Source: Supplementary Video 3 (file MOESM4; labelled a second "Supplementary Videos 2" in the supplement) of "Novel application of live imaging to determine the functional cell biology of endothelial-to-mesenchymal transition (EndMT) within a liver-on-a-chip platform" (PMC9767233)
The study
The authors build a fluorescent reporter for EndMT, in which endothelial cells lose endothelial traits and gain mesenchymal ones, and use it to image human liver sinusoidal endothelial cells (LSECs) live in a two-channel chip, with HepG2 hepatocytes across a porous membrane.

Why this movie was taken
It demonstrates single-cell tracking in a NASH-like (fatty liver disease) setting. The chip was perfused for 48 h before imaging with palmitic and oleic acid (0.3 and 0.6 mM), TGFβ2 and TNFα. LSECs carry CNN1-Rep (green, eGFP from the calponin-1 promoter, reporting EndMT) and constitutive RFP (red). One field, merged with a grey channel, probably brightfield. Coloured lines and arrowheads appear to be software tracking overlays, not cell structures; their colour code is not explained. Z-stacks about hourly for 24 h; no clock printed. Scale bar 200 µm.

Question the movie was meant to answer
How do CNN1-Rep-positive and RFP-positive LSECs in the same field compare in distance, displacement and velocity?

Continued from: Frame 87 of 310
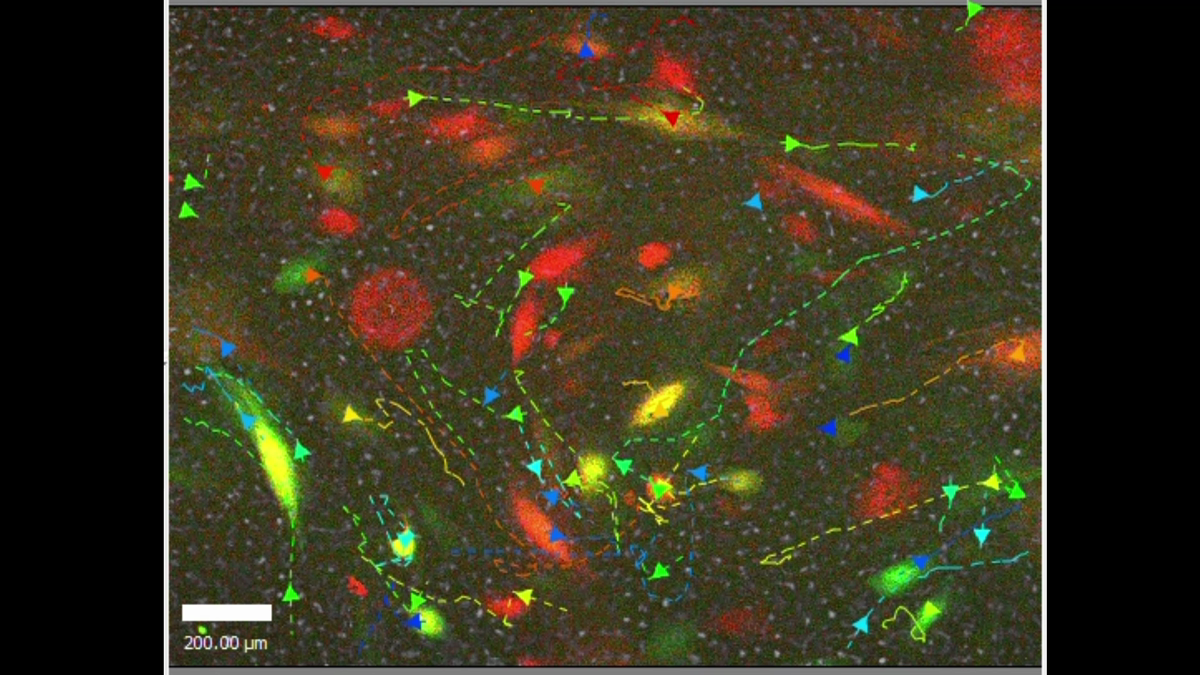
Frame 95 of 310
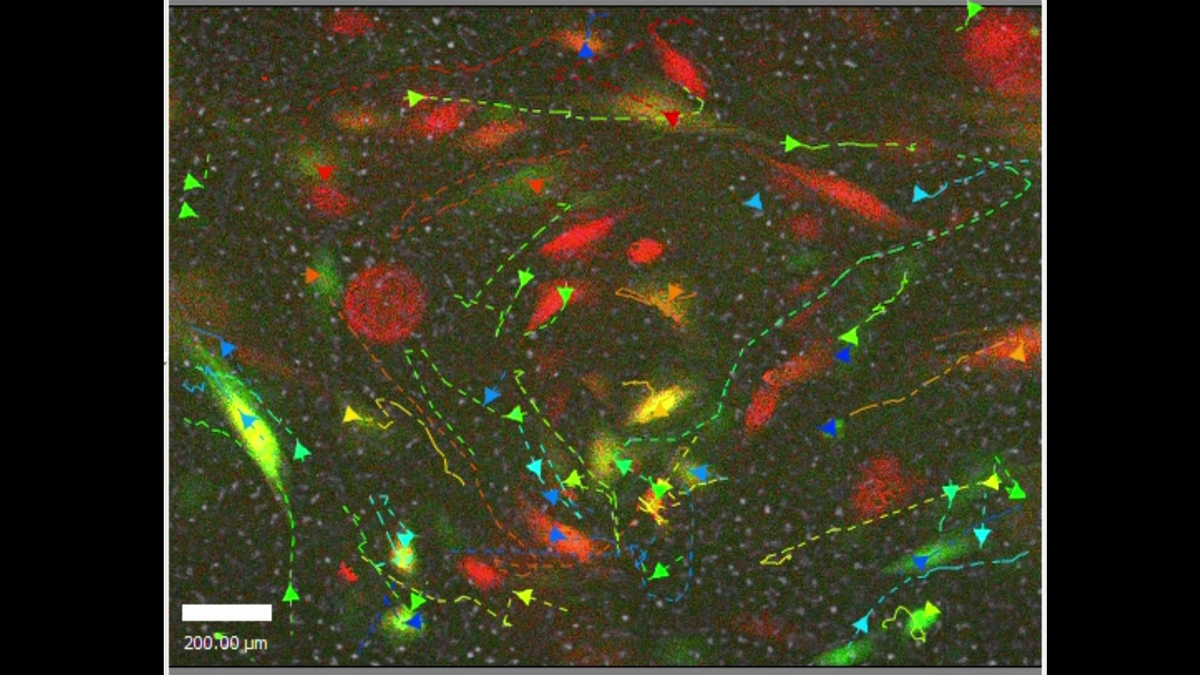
LSECs return to short, traceable steps, and the two reporter classes overlap: the clearest movers in both shift about 70–125 µm. If this is one hourly interval, that is about 1.2–2.1 µm/min, so the previous rearrangement still looks like a time jump rather than a burst of migration.

The left-hand dual-positive spindle slides about 80 µm along its own long axis, as a polarised cell does when its front advances and its rear releases. A central RFP-only cell moves as far while swinging its axis to lie nearly parallel with its RFP-only neighbour, perhaps through shared matrix or contact. Below the centre, a small, mainly CNN1-Rep cell makes the longest clear step, a little over 110 µm. At lower right, one CNN1-Rep cell stretches from compact to spindle and advances about 90 µm, another stays compact and nearly still, and a third comes in at the field edge. The brightest parked dual-positive cell does not move.

The round RFP disc is about 190 µm wide, far larger than the LSECs' compact bodies, and is probably an out-of-focus cell or cluster, so I leave it out of the comparison.

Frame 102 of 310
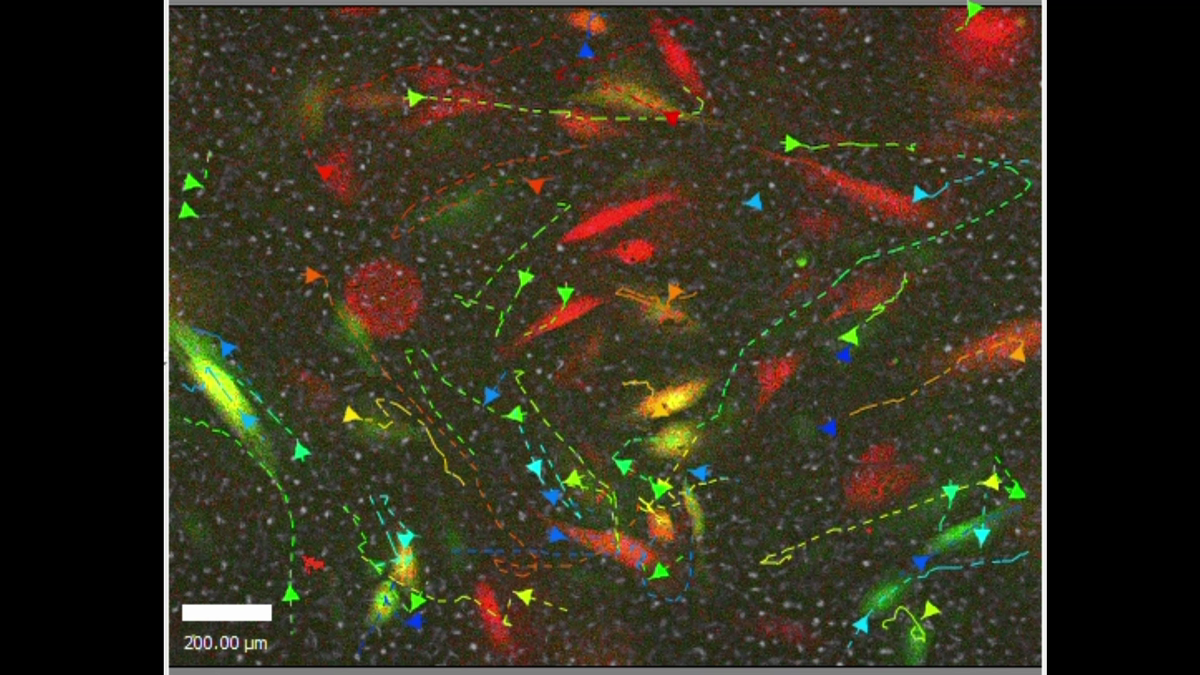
LSECs in both reporter classes lengthen and speed up again, with steps that overlap once more. The dimmer dual-positive cell travels about 160 µm and stops beside the brightest parked one, which shifts only about 25 µm. Cells with both signals, at nearly the same place, can therefore behave quite differently, probably because of polarity and adhesion state. The left-hand dual-positive spindle slides a further 130 µm along its axis.

Two touching RFP-only cells come apart: one becomes triangular after about 70 µm, and a dim spindle about 280 µm away from it is probably the other, although that identity is uncertain. This contact also looks temporary. In the central cluster, both RFP-only cells stretch along nearly parallel axes; one advances about 85 µm while the other mostly lengthens, so elongation again need not mean travel.

At lower right, the CNN1-Rep cell that had just appeared at the field edge advances about 160 µm and falls in behind an earlier spindle on the same line, while the compact one beside them shifts only about 40 µm, lengthens slightly and dims. Two cells on one line fit a shared path. No RFP-only cell clearly gains CNN1-Rep.

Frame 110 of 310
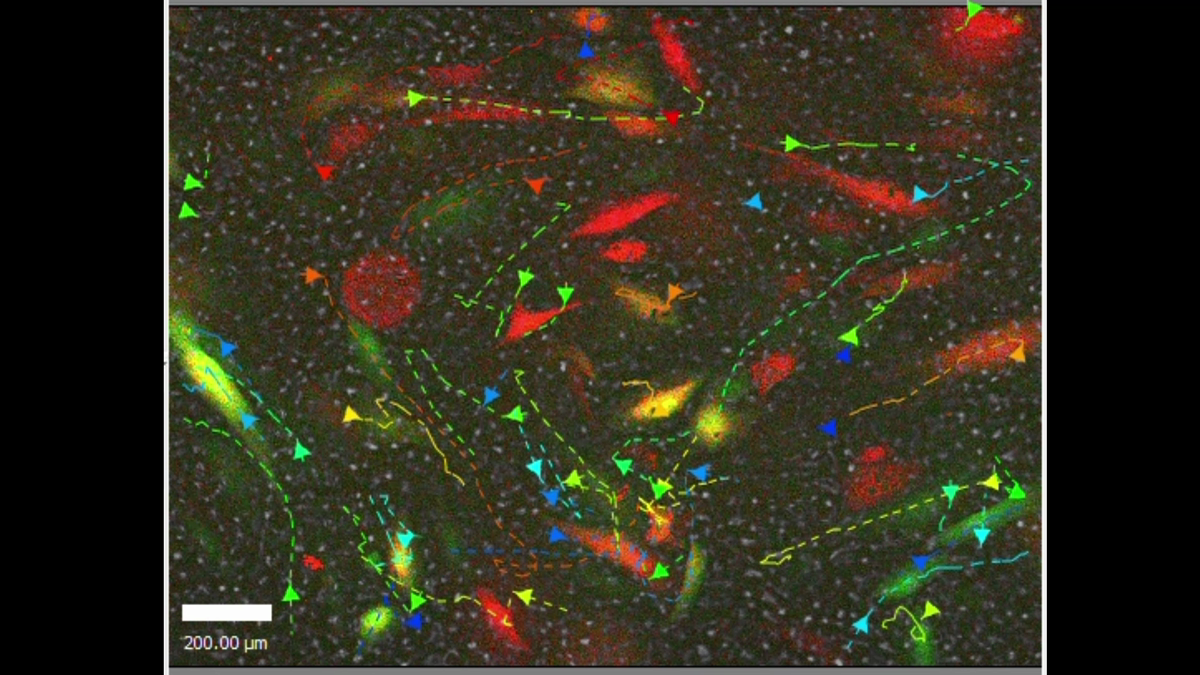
LSECs in both reporter classes mix travel, pause and reshaping, so CNN1-Rep status still does not sort fast from slow. The fastest clear mover is a thin, mainly CNN1-Rep cell below the centre, shifting about 155 µm if its identity holds. An RFP-only spindle at the right goes about 100 µm. The left-hand dual-positive spindle, after two long slides, shifts only about 35 µm, so its migration is intermittent.

The dimmer dual-positive cell leaves the brightest parked one, rounding up as it moves about 90 µm. Its stop there was brief, with no sign of lasting adhesion, and its neighbour again barely moves.

In the central cluster, the lower RFP-only cell shifts about 80 µm and turns triangular, broad and forked at one end with a thin process at the other. The fork suggests competing protrusions, although an overlapping cell could add it; which end leads cannot be told from this stack. The spindle above only shortens. No RFP-only cell clearly gains CNN1-Rep.

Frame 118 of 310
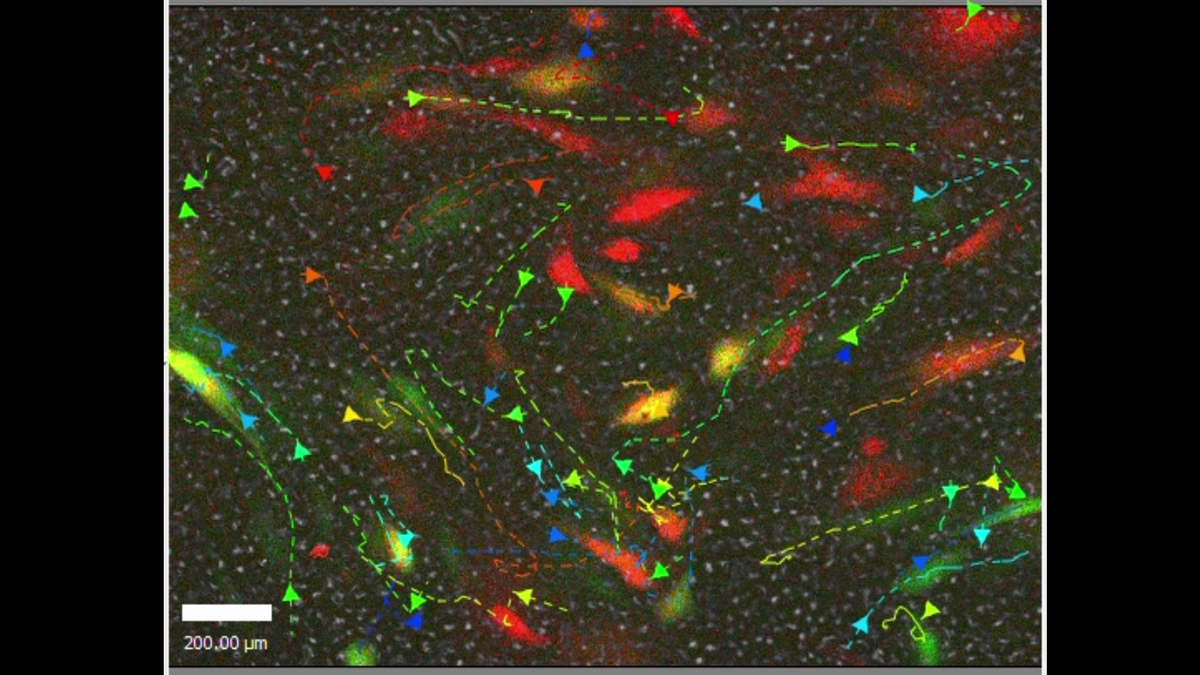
LSECs in both reporter classes again take overlapping steps. The dimmer dual-positive cell travels about 155 µm, stays compact and stops near an RFP-only cell, while the forked RFP-only cell of the central cluster shifts about 135 µm. The small, round RFP-only cell nearby barely moves, under 10 µm, and the brightest parked dual-positive cell goes only about 25 µm, so slow cells are not specific to CNN1-Rep expression.

The forked RFP-only cell becomes a compact wedge as it travels, and it moves closer to the direction of its thin process than its broad end. The thin arm was therefore probably a leading protrusion, or the cell repolarised between stacks. It now lies beside the tip of a weakly dual-positive cell, although contact is uncertain.

The round RFP disc disappears in one step without a matching track, which suggests a loose or out-of-focus object carried away by flow, rather than a crawling LSEC.

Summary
LSECs normally line liver capillaries as a thin sheet. Here, after 48 h of fatty acids, TGFβ2 and TNFα, labelled LSECs crawl as separate cells that alternate between compact and stretched shapes. The file is a loop. Frame 87 has the highest background, which then falls stack by stack to frame 79; frame 125 repeats frame 1 and frame 209 repeats frame 87. Recording time therefore runs from frames 87–118 into frames 1–79, 16 stacks. That means about 15 h if stacks are hourly, or about 1.6 h per stack if the loop spans 24 h, so speeds in µm/min are uncertain.

In that order, the dimmer dual-positive cell of frames 95–118 is the mover of frames 1–79. It travels roughly 1.1 mm net by frame 48, about 10 steps, then reverses by frame 64. The brightest dual-positive cell stays within about 100 µm. RFP-only cells include both fast and slow movers. The cells were mixed for CNN1-Rep throughout. I saw no convincing switch-on, and the number of detectable reporter-positive cells falls slightly as the image dims, so EndMT onset probably preceded imaging or was too slow to see. In one field each of the paper's other videos, the untreated control shows few CNN1-Rep cells and the TGFβ2/TNFα chip many more, which fits onset during the 48 h treatment.

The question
Partly. Both classes migrate, with overlapping step lengths and a wide spread within each. The longer steps of dual-positive or mainly CNN1-Rep cells are about 150–185 µm (frames 7, 33, 64, 102, 118), and those of RFP-only cells about 125–260 µm (frames 25, 33, 48, 64, 118). Over all 16 stacks, the dual-positive runner covers about 1.5 mm of path and 1.05 mm net, about 100 µm per step. The leading RFP-only runner also covers about 1.5 mm but only 0.65 mm net, if its identity holds through frames 25–33; another goes 0.9 mm and 0.8 mm net. The slow cells match too: the brightest parked dual-positive cell moves about 0.2 mm and 0.09 mm net, and the small round RFP-only cell about 0.15 mm and 0.02 mm net. Distance and displacement separate when a cell turns, as the dual-positive mover does (frames 48–79). I saw no consistent class difference in velocity, but I followed few cells, some identities are doubtful, and cells leaving the field shorten their tracks. The classes also overlap, since many CNN1-Rep cells carry RFP. A population difference needs the full track statistics.

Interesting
First, dual-positive neighbours include a long-distance runner and a parked cell (frames 95–118, 1–48). CNN1-Rep expression may therefore be uncoupled from motility, with adhesion or polarity deciding. TGF-β raises motility in lymphatic endothelium (PMC7194440), and every cell here was treated, so RFP-only cells may also have been stimulated. I am fairly confident of the contrast, less of the cause. Image paxillin and actin live beside a destabilised reporter.

Second, cells of both classes use shared lines, and some pass in opposite directions (frames 64, 79). This suggests guidance by matrix or membrane texture rather than one strong gradient. Confidence is moderate. Label fibronectin and collagen, compare with aligned and random substrates, and reverse the flow.

Third, cells meet and part within a few stacks (frames 25, 33, 48, 64; also 102–110). Junctions may be too weak to hold them, as expected in EndMT, but RFP-only cells part too, so loosening may precede or bypass CNN1 expression. Confidence is low to moderate, because hourly sampling can swap identities. Image every 5–10 min with labelled VE-cadherin, with and without TGFβ-receptor or NF-κB inhibition.

